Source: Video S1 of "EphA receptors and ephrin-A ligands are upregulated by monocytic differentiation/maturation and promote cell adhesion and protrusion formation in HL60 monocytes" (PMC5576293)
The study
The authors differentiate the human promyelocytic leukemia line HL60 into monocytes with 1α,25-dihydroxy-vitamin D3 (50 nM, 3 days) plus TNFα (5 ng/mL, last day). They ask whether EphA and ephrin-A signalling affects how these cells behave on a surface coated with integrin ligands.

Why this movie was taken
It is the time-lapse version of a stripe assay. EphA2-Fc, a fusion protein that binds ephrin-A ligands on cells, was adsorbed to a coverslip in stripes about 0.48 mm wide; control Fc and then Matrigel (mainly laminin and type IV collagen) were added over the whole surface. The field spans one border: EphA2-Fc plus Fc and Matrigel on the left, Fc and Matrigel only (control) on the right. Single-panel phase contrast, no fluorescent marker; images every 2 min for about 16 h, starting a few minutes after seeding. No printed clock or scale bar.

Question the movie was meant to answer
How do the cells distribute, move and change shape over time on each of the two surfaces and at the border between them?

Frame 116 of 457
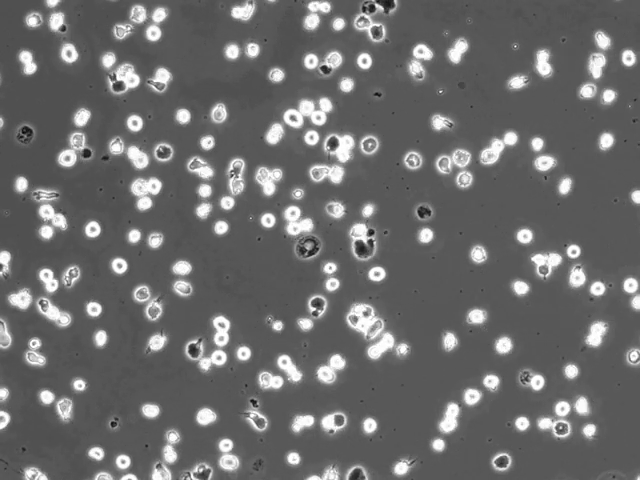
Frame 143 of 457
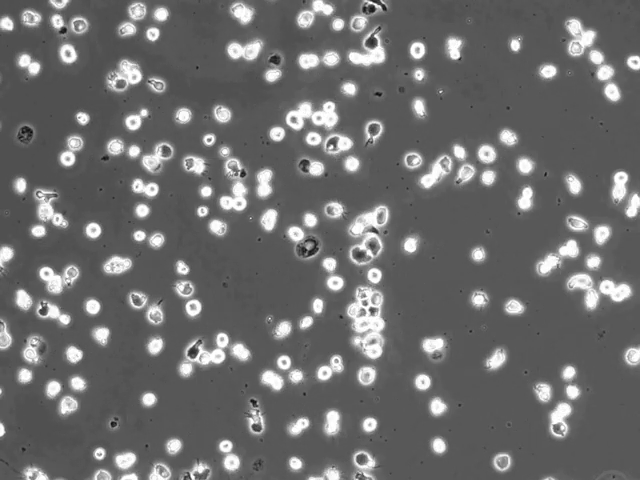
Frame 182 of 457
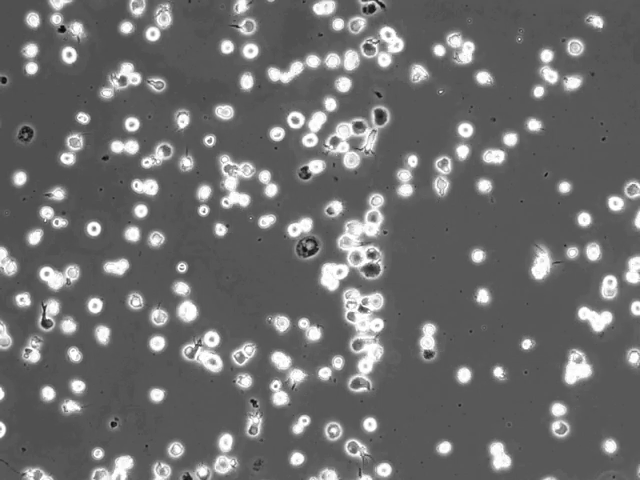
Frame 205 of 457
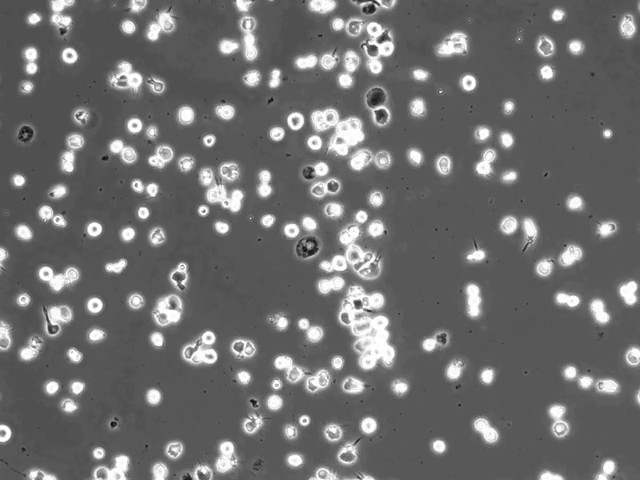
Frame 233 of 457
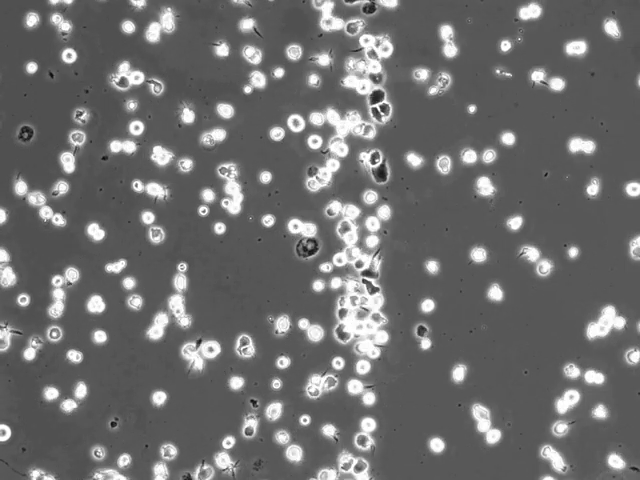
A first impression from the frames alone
Spreading at the edge is rapid, local and repeatedly reversible while cells remain held. Newly arrived cells can be dark and flat within minutes (frame 105; lower column by 300–305), then contract without leaving. Later patches flatten in the lower column (417–446) while the upper column stays mostly compact. Retention and spreading are therefore separable, and neighbours sometimes spread together. Inference: contact triggers integrin engagement, while local arrivals, packing or neighbour coupling set later rounds. Chance overlap of independent pulses is possible.

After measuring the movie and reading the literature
Arriving cells spread briefly, then stay put
Monocyte-like cells that wander onto a strip coated with the EphA2 protein stop at its edge, and some flatten within minutes, round up and stay, as the paper already says; coordinated repeat rounds of flattening are not supported.

Three tests were needed: that spreading follows arrival, that cells stay after rounding, and that later rounds recur and are coordinated. The third failed or could not be decided. Only 1 of 6 followed cells clearly re-extended, with 1 more possible, and neighbouring onsets were no more clustered than after shuffling, with only 17 events. The share of all arrivals that spread could not be measured, because automated tracking missed known cases, and several arrivals stayed bright.

The first test holds in narrower form. Cells on the control surface move freely while those on the EphA2-Fc side are mostly held. Of 18 dark events at the S1 border from frame 60 on, 10 were cells that had just come in from the control side. The fastest was bright at frame 103 and a flat sheet at 104, two minutes later; another waited about 14 minutes. In S2, 3 of 5 border events were such arrivals, some with no touching neighbour. After frame 60 none of the S1 control or interior events was a fresh spread. Yet early in both movies cells also spread on the control, and one S2 control body darkened twice, though a bright cell overlies it. Spreading is therefore not exclusive to the Eph/ephrin surface.

The second test holds for a few cells. Of 6 followed, none was seen to go back to the control; 4 stayed near their stopping place, 1 crawled along the column, and 1 was lost in the crowd. One was fully round at 186 and apparently still there at 264. Flatness and retention can come apart. Dark periods ran from 3 to 148 frames, which fits variable single pulses better than cycles. In S2 one cell moved inward after rounding.

The late lower patch is real but begins inside the crowd, without a clear new arrival. Column growth in S1, absent in S2, goes with a net leftward drift seen only in S1; that concerns supply, not spreading.

Seen: stopping, flattening, rounding, staying. Untested: ephrin or integrin signalling as cause. The source paper already says that cells crossing onto the stripe stopped, temporarily spread and remained as if tethered, and that round cells repeatedly extended protrusions (Figs 8-10). What is left is timing detail and an unsupported coupling idea. Score: low.

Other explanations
1. Generic first-contact spreading of a freshly settled monocyte, needing no Eph/ephrin signal (about 40% as a contributor). For: dark cells peak soon after seeding and fade; early control spreading in both movies and in Fig. 9a. Against: no fresh spread among S1 control events after frame 60 (0 of 3); in S2 one ambiguous re-darkening there.
2. Rounds set by neighbours or packing (about 10%). For: small groups grey together at 134-140, 300-308, 432-446. Against: onsets no more clustered than shuffles. Grey tone in packed cells may be altered phase halo (inference).
3. Passive tethering alone (about 15%). For: cells remain after rounding. Against: active flattening; the authors' naive-cell result.
4. Drift as supply. Net leftward drift of control objects in S1 (about 1 px/frame after frame 60), not S2 (+0.6 late); the S1 column grows from 18 to 44 detections, S2 does not. May explain column growth, not spreading.
5. Focus or exposure artefact (<3%): one cell changes while neighbours do not.

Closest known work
PMC5576293 (source, opened): nearest; same event and cells, qualitative. Left over: delays, durations, and a negative low-power test of coupling. PMC4314628 (opened by passages): PC3 cells on immobilised ephrin-A1 strengthen beta1-integrin adhesion to collagen I within 60 s; same fast Eph-to-integrin idea, but force spectroscopy, Eph rather than ephrin stimulation, no spread-then-round cycle. PMC9775184 (opened by passages): similar stripe assay, liver macrophages on ICAM-1, fixed at end point. PMC4789268 (search abstract only, not opened): spreading on IgG surfaces, a general analogue.

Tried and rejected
Automated arrival tracking found only 9 (S1) and 5 (S2) and missed known spreading arrivals, so its zero for S1 is discarded. An intensity trace of the 176 cell slid to its upper neighbour; that cell was read by eye. Event lists included debris and needed viewing. Durations split when tone crosses threshold, so they are approximate lower bounds. Myosin, integrin or ephrin blocking and a marker for true spread area cannot be run on these movies.

